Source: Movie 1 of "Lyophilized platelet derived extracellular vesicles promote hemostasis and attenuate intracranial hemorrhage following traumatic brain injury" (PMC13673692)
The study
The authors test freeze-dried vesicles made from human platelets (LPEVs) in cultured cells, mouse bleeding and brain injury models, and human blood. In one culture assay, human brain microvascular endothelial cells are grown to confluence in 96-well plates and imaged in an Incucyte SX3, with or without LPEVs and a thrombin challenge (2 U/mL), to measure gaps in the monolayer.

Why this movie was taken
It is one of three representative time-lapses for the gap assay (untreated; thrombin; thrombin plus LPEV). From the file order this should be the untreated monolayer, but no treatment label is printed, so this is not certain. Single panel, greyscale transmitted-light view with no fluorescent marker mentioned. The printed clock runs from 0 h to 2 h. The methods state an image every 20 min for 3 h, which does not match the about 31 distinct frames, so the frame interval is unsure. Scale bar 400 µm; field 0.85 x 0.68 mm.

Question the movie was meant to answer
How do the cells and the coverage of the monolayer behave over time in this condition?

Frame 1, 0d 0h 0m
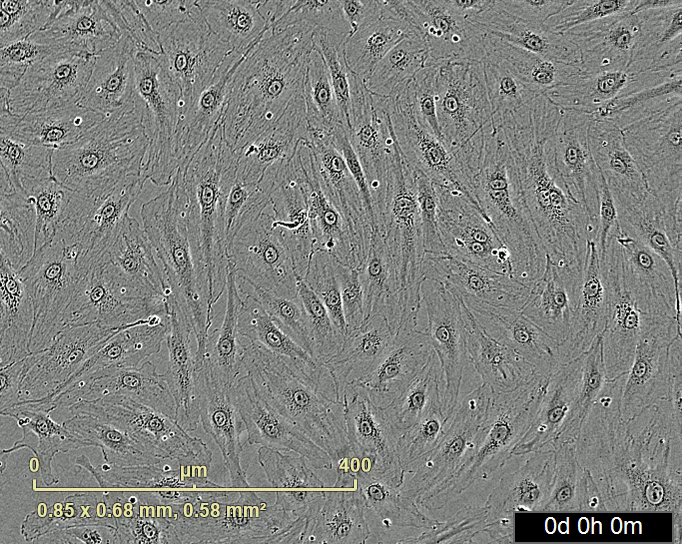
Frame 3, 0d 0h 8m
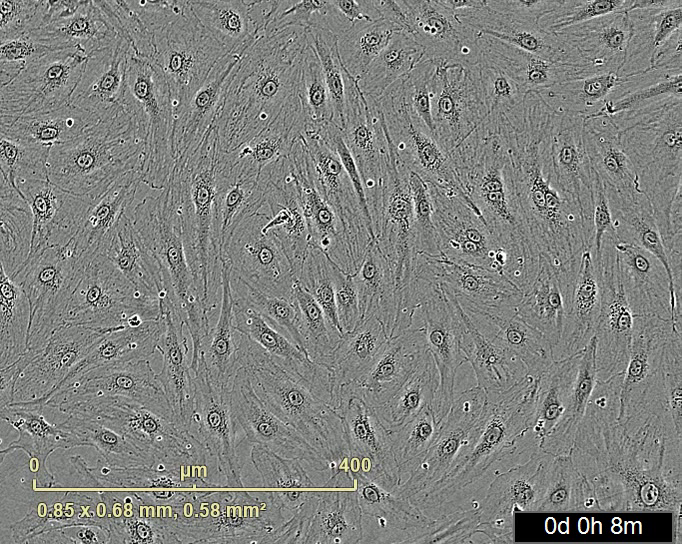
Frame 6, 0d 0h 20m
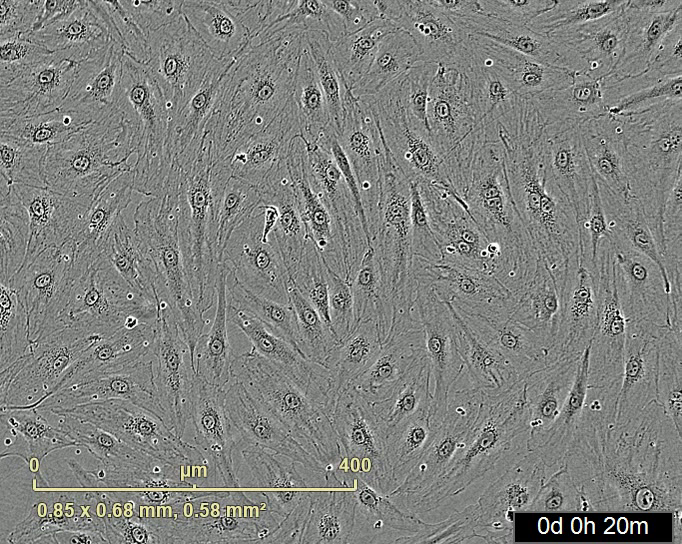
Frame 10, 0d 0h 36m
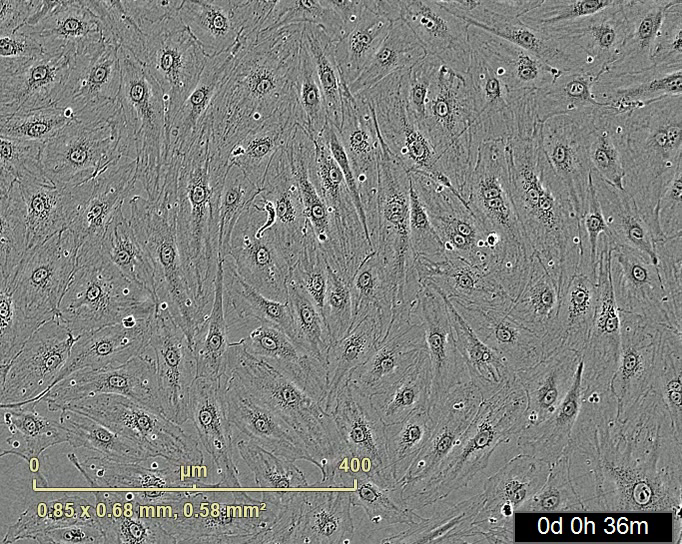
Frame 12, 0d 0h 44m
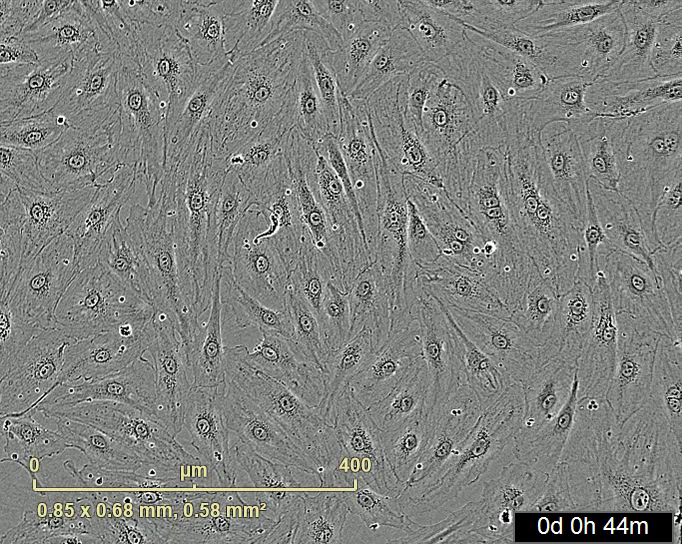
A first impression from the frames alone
Cells slide in opposite directions along their shared long axis in a nominally untreated, confluent sheet, while the left side barely moves. Seen: near the centre and right, neighbouring spindle cells move along their long axes in opposite directions, some by 45-70 µm relative to the sheet. Of 57 tracked nuclei, 25 move more than 20 µm, and many on the left hardly move. Coverage is nearly constant, so cells are exchanging neighbours. Known: antiparallel streams with frequent neighbour exchange are described for endothelial sheets on grooved substrates (PMC9120158). Inference: local alignment on an ordinary plate may be enough to produce such lanes. Sliding junctions could leave a sheet that looks covered but is leaky.

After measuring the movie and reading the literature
Cells glide past each other in untreated sheet
In one untreated sheet of brain blood-vessel cells, 36 of 75 tracked cells moved more than 20 micrometres in two hours, mostly along their own long axis and often opposite to a neighbour, but with no clear sign that they form organised lanes.

What could not be tested comes first. There is one untreated field, no junction marker, no tracer, and the figure panel of this assay could not be opened. Cause, replication and leakiness are therefore open.

The paper uses the movie as the quiet control for thrombin gaps. Coverage is steady: low-texture area stays at 11-13%, while the same measure rises from 42% to 57% in the thrombin movie.

Yet the cells move. After drift correction, 36 of 75 tracked nuclei moved more than 20 um in two hours relative to the sheet, and 7 more than 45 um. Three of the fastest were followed by eye. The left third is quieter, 10.6 um against 27 and 25 um, whichever reference is used. The observation stands.

Movement follows each cell's own axis: 82% of the 45 movers lie within 30 degrees of local texture, and headings persist. Of 46 close mover pairs, 23 go opposite ways and 10 the same way. This exceeds chance (p=0.015), but not in the second hour, not at wider distances, and not convincingly without the two fastest cells.

Lanes should make side-by-side cells oppose and front-to-back cells follow. Side-by-side pairs are 10 opposite against 8 parallel of 28; front-to-back pairs are 13 against 2 of 18. That argues against lanes, with three cautions: the side-by-side test is weak, detecting imposed narrow lanes in only 24-61% of simulations; side-by-side opposition is borderline in the first hour (p=0.06); and front-to-back opposition vanishes at 100 um (13 against 8 of 27) and in the second hour. Wide lanes are unlikely; narrow ones are not shown and not fully excluded.

The best reading is individual gliding of spindle cells on locally aligned neighbours. Weak coupling is inferred. The nearest paper, PMC9120158, already reports bidirectional endothelial motion with neighbour exchange on grooves, local aligned domains on flat controls, and independent axis-bound motion after EDTA. Only the cell type and plate are new here. The median speed, about 10 um/h, is close to the 12 um/h reported for HUVEC and immortalised brain endothelium, and far above tight iPSC-derived sheets, about 15 um in 40 h (PMC5543552).

For users of the assay, one caution: the control cells are more spindle-shaped, denser and about twice as mobile as those of the two treated movies. Whether treatment, density or cell state explains this cannot be decided from one field each. The source text and supplement legends read do not mention motility.

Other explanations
1. Antiparallel lanes or streams: about 0.12. For: opposite pairs exceed chance in hour 1, side-by-side borderline then (p=0.06). Against: in 300 simulated runs per setting, lanes almost never (0-0.3%) gave front-to-back cosines as low as -0.57; no lane is visible. But that -0.57 holds only within 90 um and in hour 1.
2. Drift or tracking artefact: <0.03. Against: backward tracking, by-eye checks, left-third reference.
3. Collision, repulsion or daughter cells parting, as a contribution: about 0.15. For: pair 104/49 parts from 37 to 110 um in opposite directions. Against: of 13 opposite front-to-back pairs, 8 converge and 5 part; dropping 104/49 changes nothing. Divisions were not searched for systematically.
4. Changed or mixed cell population (late passage, mesenchymal change, fibroblast- or pericyte-like cells), compatible with the main reading: about 0.25. For: spindle shape differs from the rounder cells of Movies 2 and 3 at 0 min. Against: no marker; density or time in culture could do it.
5. Scratch or groove guidance: <0.05. No straight scratch seen in two brightened frames; axes vary across the field.

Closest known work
PMC9120158 (opened, passages) is nearest: HUVEC sheets on 5-um grooves form antiparallel streams 100-150 um wide, about 30 um/h, about 3 neighbour exchanges per hour; flat controls show only local domains of aligned, coordinated movement; EDTA-treated cells move independently along the groove axis within a monolayer. Same: motion both ways along a shared axis with neighbour exchange. Differs: no grooves, brain endothelium, no demonstrated streams. Left as new: only the cell type and plate, in one field.
PMC5543552 (opened, passages): iPSC-derived brain endothelium moves about 15 um in 40 h; HUVEC and immortalised brain endothelium about 0.2 um/min (12 um/h). Same: confluent brain endothelium. Differs: cobblestone and tight. The median here (19 um in 2 h, about 10 um/h) is ordinary for HUVEC or immortalised brain cells.
PMC7815704, PMC4320108 (not opened, abstracts): lamellipodia at dynamic junctions can support the barrier, a lead against equating sliding with leak.

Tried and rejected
Idealised lane control (lateral -0.67, axial +0.13) overstated the power; with real positions and axes, 60-um lanes give only -0.27 lateral and -0.06 axial. Alignment strength does not explain the quiet left. Small-gap texture between the parting pair 104/49 fluctuates without a trend; a smooth patch is visible around frames 9-15 but may be thin lamella. The texture measure does detect gap opening in Movie 2 (42% to 57%), so flat coverage here excludes only large-scale change. Leak: cannot be tested.

